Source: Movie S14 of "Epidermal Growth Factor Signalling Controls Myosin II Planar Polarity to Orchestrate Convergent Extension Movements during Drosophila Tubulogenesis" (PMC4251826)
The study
The authors film the Malpighian tubules of living Drosophila embryos, which change from short, wide tubes to long, narrow ones without cell division. They follow cell movement, cell shape and Myosin II, and test the role of EGF signalling.

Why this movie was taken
It allows distal tubule cells (towards the blind tip) and proximal cells (towards the hindgut) to be compared in one live stage 15 anterior tubule, with no EGF manipulation. Left panel: cell membranes (ctB>GAP43::GFP, driven in tubule cells). Middle: Myosin II light chain (sqh-Sqh::mCherry). Right: merge, membrane green and Myosin II red. The related figure describes it as a basal view. Anterior is left, dorsal is up. The frames carry no labels showing which part is distal or proximal. The printed clock runs from 00:00 to 02:00, read as min:s; about 11 distinct frames suggest roughly 12 s steps. Scale bar 10 µm.

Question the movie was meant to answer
Where and when is Myosin II seen in cells of the two tubule regions, and how do the cell outlines behave over the same time?

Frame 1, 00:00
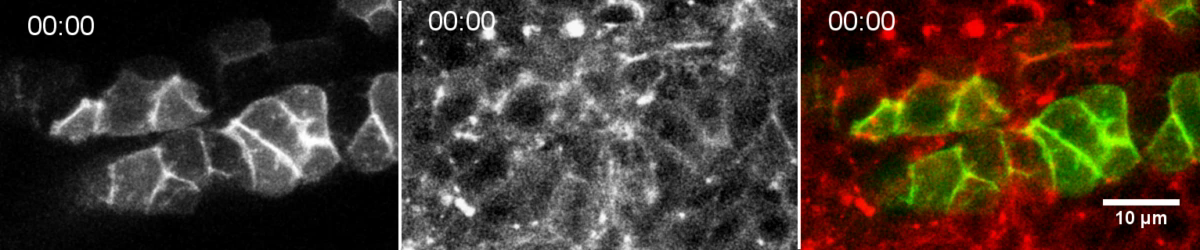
The Malpighian tubule is a single-layered epithelial tube whose cells surround a lumen, with their basal surfaces facing outward. By stage 15 it lengthens without division: cells intercalate around the circumference, so fewer cells encircle the lumen and the tube becomes longer and narrower. The study links this to EGF from the tip-cell lineage, which polarises the cells so that Myosin II gathers in pulses at the basal, proximal cortex and briefly shortens each cell circumferentially. This movie probes whether distal and proximal cells use Myosin II alike, with EGF signalling unmanipulated.

At the start, the tubule cells remain tightly joined, with GAP43::GFP brightest along shared borders. They lie in two rows separated by a narrow unlabelled gap, probably two limbs of one looped tubule. Anterior tubules fold at a kink that leads forward, with the distal tip more posterior (PMC3898071), and by stage 15 the distal part has narrowed while the proximal part is thicker (PMC2963794). In the study's labelled lateral stage 15 view the distal limb is the dorsal one. The narrow upper row is therefore probably distal and the broader lower row proximal; within the upper row, anterior would then be the proximal direction.

Sqh::mCherry is also expressed by surrounding tissues, so its puncta and the strong line above the rows cannot simply be assigned to the tubule. Within labelled cells it already follows the dorsal edges of the upper row's posterior cell and patches around that row's small anterior cell, but is faint in the lower row. I see no clear one-sided crescent yet.

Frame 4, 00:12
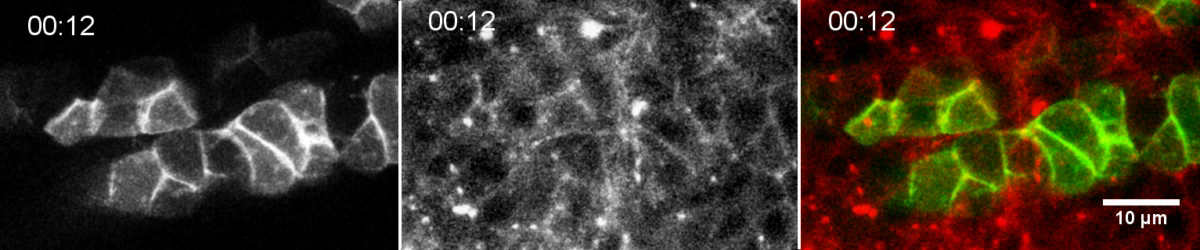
The tubule cells hold their arrangement over these 12 s. The same neighbours still share the same GAP43::GFP borders, with no contact lost or gained, so this interval shows no intercalation step. The middle cells of the lower row are outlined more crisply and the upper row sits slightly further left. Because the surrounding tissue also looks different, a small shift in focus or embryo movement explains this better than active reshaping.

Sqh::mCherry changes more than the membranes do. The strong line above the rows is gone, supporting the earlier caution that it was not tubule myosin, while a thin line now follows the lower row's edge facing the gap. That line could be cortical Myosin II on the tubule's basal side or in an adjoining cell. In the upper, probably distal row, myosin along the posterior cell's dorsal edges keeps its strength, as a steady cortical pool would, whereas the small anterior cell loses the bright patch on its gap-facing edge and keeps only a spot. The bright body where the rows approach each other lies largely outside the labelled cells and is not convincingly a tubule crescent. In other epithelia, actomyosin pulses usually build over tens of seconds or longer, so one step cannot establish a pulse.

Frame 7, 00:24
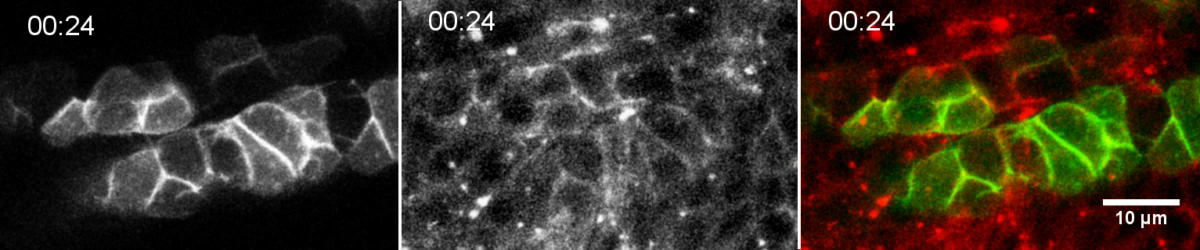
The tubule cells still keep their junctions: the wedge-shaped cells of the lower row share the same GAP43::GFP borders, so no intercalation step is resolved after 24 s. A small dim cell or space in the middle of that row now has a rounder outline, and a thin-walled, dimly labelled cell shows more clearly toward the posterior end. The upper row's posterior cell looks flatter too. Because the surrounding tissue has changed as well, the optical section has probably shifted again, and neither change can be read as contraction.

Sqh::mCherry now marks cell outlines more widely, including cells outside the labelled tubule, as expected for cortical Myosin II in many tissues. The thin line along the lower row's gap-facing edge is no longer distinct, so it was either short-lived or left the focal plane. A short bright streak now follows the posterior-dorsal edge of the upper row's posterior cell, but it runs on into the outline of an adjoining, barely labelled cell, so its owner is unclear. The bright body between the rows remains mostly outside labelled cells, while a faint arc near the upper edge of the large lower-row cells may be cortical Myosin II. None of these is yet a convincing basal crescent.

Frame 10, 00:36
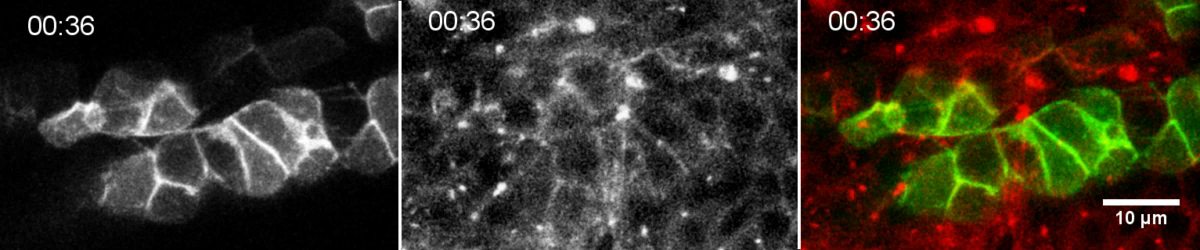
The tubule cells remain tightly joined, with the lower row's wedge-shaped cells keeping the same GAP43::GFP borders, so no intercalation step has occurred by 36 s. The upper row's posterior cell rests against the lower row, and a thin membrane line runs from the upper row's underside to the lower row. It may be a cell edge or fine process linking the two limbs. Fine labelled processes also cross the dark space behind the lower row to the next labelled cell; this space could hold a cell that does not express the driver.

The upper row's posterior cell looks more pointed, and a small Sqh::mCherry patch overlaps its bright dorsal edge. Myosin has lined this edge since the start, and the patch is about as strong as the line was at 00:00 and 00:12, so it fits a persistent cortical pool better than a new pulse. Local actomyosin tension could sharpen the outline, but membrane signal brightens there too and the surrounding Myosin II outlines have changed, so another focus shift could explain the shape. Two bright bodies between the rows still lie largely outside labelled cells.

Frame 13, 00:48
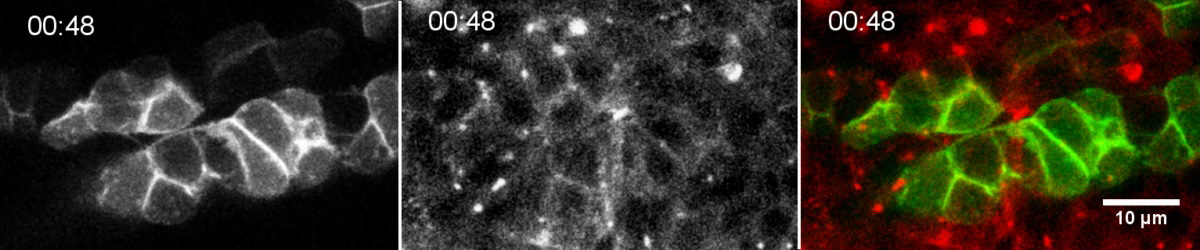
The tubule cells keep their neighbours through 48 s: the wedge-shaped cells of the lower row share the same GAP43::GFP borders, so intercalation has not visibly advanced. Behind them, the small bright ring-like outline is still distinct, probably a narrow end of a cell caught in cross-section. Faint cells appear anteriorly, which again points to a changed optical section rather than remodelling.

The Sqh::mCherry patch on the upper row's posterior cell has not grown. A thin line of similar strength still follows the anterior and dorsal edges, and the cell is still pointed. This weakens the case for a contractile pulse there and favours steady cortical myosin. Of the two bright bodies between the rows, one has gone and the other persists, flattened, where the rows meet, still not clearly inside a labelled cell.

A faint Myosin II line along the border between two large wedge cells appears in both frames. It probably reflects steady junctional myosin, unlike the one-sided basal crescent expected of a pulse.

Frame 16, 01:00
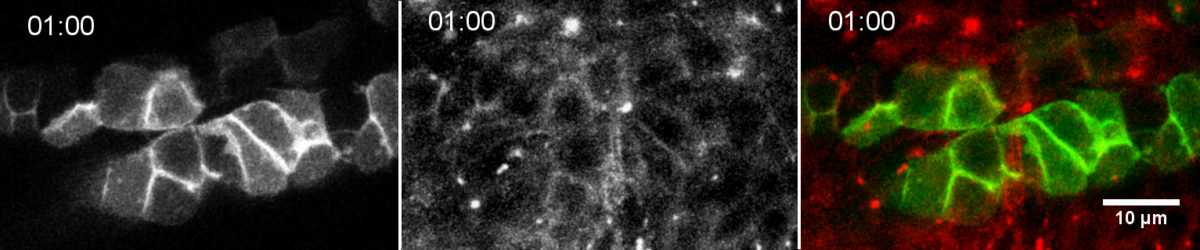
The tubule cells still hold their neighbours at one minute: the shared GAP43::GFP borders in both rows persist, so no intercalation step has completed. The upper row's posterior cell has gone from pointed to blunt and dome-like in 12 s, its outline growing from about 27 to 32 µm², mostly across the tubule, while its border with the anterior neighbour stays bright. Relaxation after a brief contraction could do this, but no myosin crescent preceded it, so a shifted optical section is at least as likely.

Sqh::mCherry now traces this cell's anterior, dorsal and posterior edges as one thin line and is weakest on the gap-facing side, with no focused crescent building. The bright body where the rows meet has shrunk. The faint Myosin II line between the two large wedge cells persists, supporting steady junctional myosin. A vertical myosin band, resolving into two close parallel lines, crosses the unlabelled gap within the lower row. Fainter signal continues dorsally beyond that row, so the band probably belongs to adjoining tissue, though an unlabelled cell in the gap could contribute.

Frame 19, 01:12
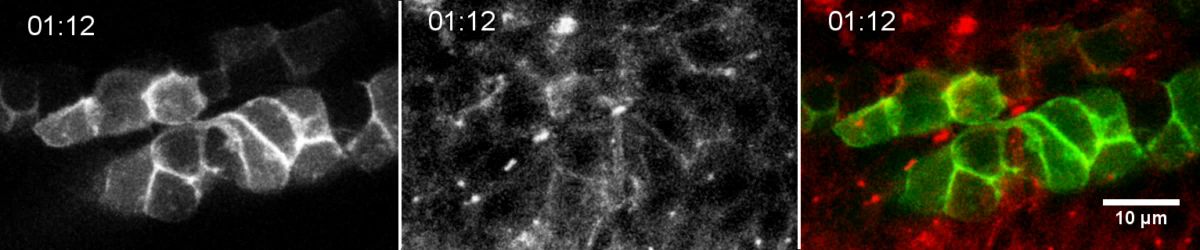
The upper row's posterior cell now shows the strongest candidate yet for basal Myosin II in the tubule. Where this cell had a dark centre at 01:00, Sqh::mCherry now fills its anterior half and is brightest along its anterior and dorsal edges, within the GAP43::GFP outline. If this row is the distal limb, anterior is the side toward the kink, so the enrichment lies where the study places its proximal basal myosin.

The same cell has changed from a dome to a closed, rounded polygon with brighter membrane signal across its face, but its area is unchanged at about 31 µm², so contraction is not shown. The section may have moved closer to its basal surface, bringing existing cortical myosin into view; altered outlines elsewhere favour some focus change. If the patch fades in place while the outline stays sharp, a pulse becomes more likely.

In the lower row, the ventral wedge cell and the cell behind it now share a short, clearer border, while the ring-like outline nearby has faded. This may be early lengthening of a contact or a change of depth. Traceable neighbours remain joined and no exchange has completed. The faint line between the large wedge cells persists, again fitting steady junctional myosin.

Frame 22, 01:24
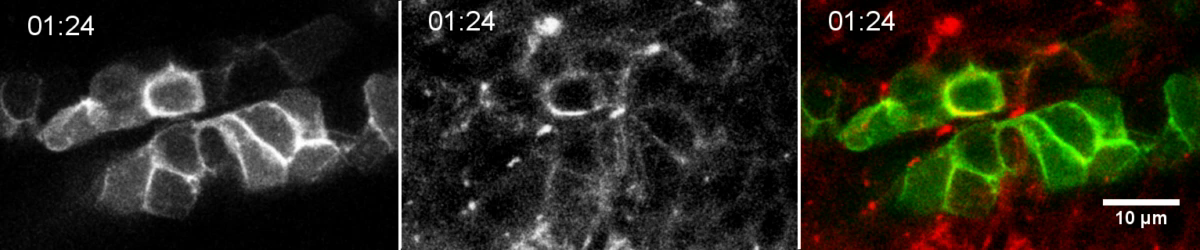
The upper row's posterior cell now carries the clearest one-sided Myosin II crescent so far. Over 12 s the signal filling its anterior half has cleared, leaving a cortical ring of Sqh::mCherry with a sharp, bright arc along the edge facing the gap. The arc stands out although Sqh::mCherry has dimmed to under half its starting level across the field, probably by bleaching, so it is not left-over signal. It overlaps the GAP43::GFP border, placing it at this cell's cortex or one pressed against it.

The anterior edge, probably the proximal one, remains the second strongest, so myosin has extended from there around to the gap-facing side rather than simply switching edges. The membrane signal has also changed from a filled face to a thick ring around a dark centre, so a deeper section through the cell could explain part of this. The outline is only slightly smaller, about 30 against 31 µm², so contraction is unproven. This cell has also begun to part from the lower row it rested against, and a dark slit now separates them.

No comparable crescent appears in the lower, probably proximal row, whose cells keep their neighbours.

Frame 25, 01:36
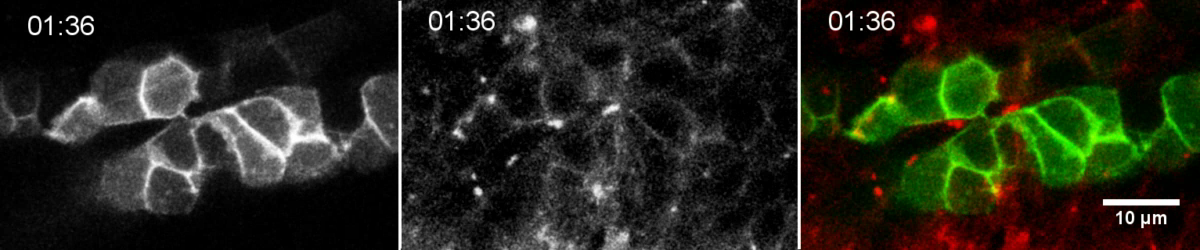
The upper row's posterior cell has lost its Myosin II crescent within one 12 s step. The bright Sqh::mCherry arc along its gap-facing edge is gone, leaving only a weak line on the anterior edge and diffuse signal posteriorly. Meanwhile the cell has enlarged from about 30 to 39 µm², almost entirely across the tubule (5.9 to 7.2 µm) and hardly along it, while a large wedge cell in the lower row stays near 35 µm². Myosin disassembly followed by circumferential relaxation would produce both changes, and the sequence of a filled patch, an arc and then loss resembles a short pulse. But the membrane signal now fills the cell's face again, so the section has probably shifted and may have left the myosin behind. The 01:12 test of fading in place is only partly met.

The row's small anterior cell now has bright Myosin II spots at its anterior tip and its posterior-dorsal corner, so this upper row has a second active cell. The two bright bodies between the rows remain distinct from the lost arc, though the anterior one now touches the upper row's underside. A new Myosin II spot touches the posterior edge of the lower row's anterior group, but it borders unlabelled tissue, so its owner is unclear. The lower-row cells keep their neighbours.

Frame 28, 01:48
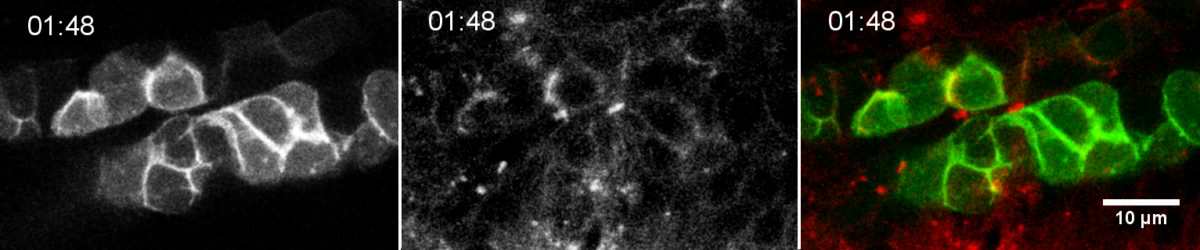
The upper row's posterior cell has rebuilt a one-sided Myosin II crescent, now along its anterior edge. Where only a weak line remained at 01:36, a broad Sqh::mCherry arc curves along the GAP43::GFP border and sits slightly toward this cell's interior, so the myosin is probably its own rather than its anterior neighbour's. The bright body in the gap stays separate. Return on the side strong at 01:12 is what repeated pulses would give, and if this row is the distal limb, the crescent is on the proximal side.

The upper row's small anterior cell also carries myosin along its anterior and dorsal edges, where earlier spots now form a weaker, more continuous arc. A shared anterior bias in two cells suggests tissue-level polarity. As the crescent forms, the posterior cell shrinks from about 39 to 33 µm², mainly across the tubule, as a circumferential contraction would. A wedge cell used for comparison also shrinks a little, so refocusing could contribute and contraction is suggested rather than proven.

In the lower row, new membrane lines cut across the dim cell beneath this one, as though a neighbour's edge were wedging over it or a different depth had come into view. The row shows no comparable crescent, and no neighbour exchange has completed.

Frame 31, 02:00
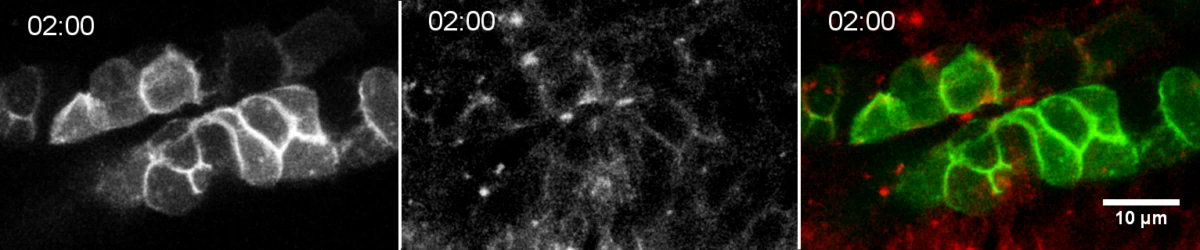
The upper row's posterior cell loses its anterior Myosin II crescent within one 12 s step, leaving a weak line there. Sqh::mCherry now lies at the opposite side, along its posterior edge and as a brighter patch where that edge meets the gap. This side would be distal if the upper row is the distal limb, so myosin is not confined to the proximal cortex here. The cell also broadens again, to about 38 µm², with membrane signal across its face; relaxation as the crescent disassembles would fit, but a shifted section could produce both changes. The two bright gap bodies persist separately.

In the lower row, the line crossing the dim cell now runs from one side to the other, splitting its outline into a faint dorsal part and a smaller ventral one. This could be one cell edge sliding over another or a different depth. The ventral wedge cell's border with the cell behind it has lengthened to about 4 µm, from almost nothing at 01:00, as the border between the two wedges shortened. No exchange is completed, but the contacts may be remodelling. Faint Myosin II along the wedge borders stands out more mainly because the surrounding signal has dimmed, again suggesting steady junctional myosin.

Over two minutes, cortical Myosin II was stronger and varied most in the upper, probably distal row, with two anterior enrichments and two on other sides in one cell, while the lower, probably proximal row formed no crescent.

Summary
The Malpighian tubule is an epithelial tube that elongates as its cells intercalate around the lumen. The study proposes that EGF from the tip-cell lineage polarises them, so that pulses of basal, proximal Myosin II shorten cells circumferentially and bias their movement.

Here, two rows of GAP43::GFP-labelled cells are probably two limbs of one looped tubule: the narrow dorsal row distal, the broader ventral row proximal. Traceable cells complete no neighbour exchange from 00:00 to 02:00. Until 01:00 the upper row's posterior cell has a steady line of Myosin II, mainly on its dorsal and anterior edges. Myosin then fills its anterior half (01:12), forms a gap-facing arc (01:24), fades (01:36), returns anteriorly (01:48) and lies posteriorly and toward the gap (02:00). The cell's outline enlarges from about 30 to 39 µm² as the arc is lost, mostly across the tubule, and shrinks to 33 µm² as the anterior crescent returns. Repeated myosin assembly and circumferential contraction could explain this, but shifting focus probably contributes. Lower-row cells show only faint Myosin II along shared borders. From 01:24 the rows part, and at 01:48 to 02:00 a membrane line divides the outline of one dim lower-row cell.

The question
The movie supports a difference between the regions. Changing, one-sided Myosin II appears in the upper row, chiefly in one cell from 01:12 to 02:00 and also in its small anterior cell at 01:36 and 01:48; the lower row forms no crescent. The frames carry no region labels, but the study's lateral stage 15 movie shows the distal limb dorsal, with strong Myosin II bursts there and few proximally, and anterior tubules fold with the kink leading and the tip posterior (PMC3898071). On that reading the anterior crescents at 01:12 and 01:48 are proximal, as the study proposes, but those at 01:24 and 02:00 are not purely so. Cell size changes in step with the later crescents, although contraction is not proven. Twelve-second sampling, probable focus shifts, few cells and steady Sqh::mCherry dimming, probably bleaching, limit conclusions about timing and polarity.

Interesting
First, the upper-row cell's myosin changes sides between 01:24 and 02:00. Its polarity may be unstable, or different depths may have been sampled. Confidence is low; fast z-stacks with a tip-cell marker would separate these.

Second, in the lower row the straight border between the two large wedge cells shortens while the border between the ventral wedge and the cell behind it lengthens, from almost nothing at 01:00 to about 4 µm at 02:00. Contacts may remodel in the proximal limb without a visible basal crescent. I am moderately sure of the change but not its cause, since a drifting section through slanted cells could produce it; z-stacks following this border would test it.

Third, the unlabelled gap within the lower row is crossed by a Myosin II band, seen as two parallel lines at 01:00 and 01:24. The gap might hold stellate cells, which join from mesoderm and are still clustered proximally at stage 15 (PMC2963794). But fainter signal continues dorsally beyond the row, which favours adjoining tissue for at least part of the band. Confidence is low; a stellate-cell marker such as Teashirt, with a membrane label in all cells, would tell.

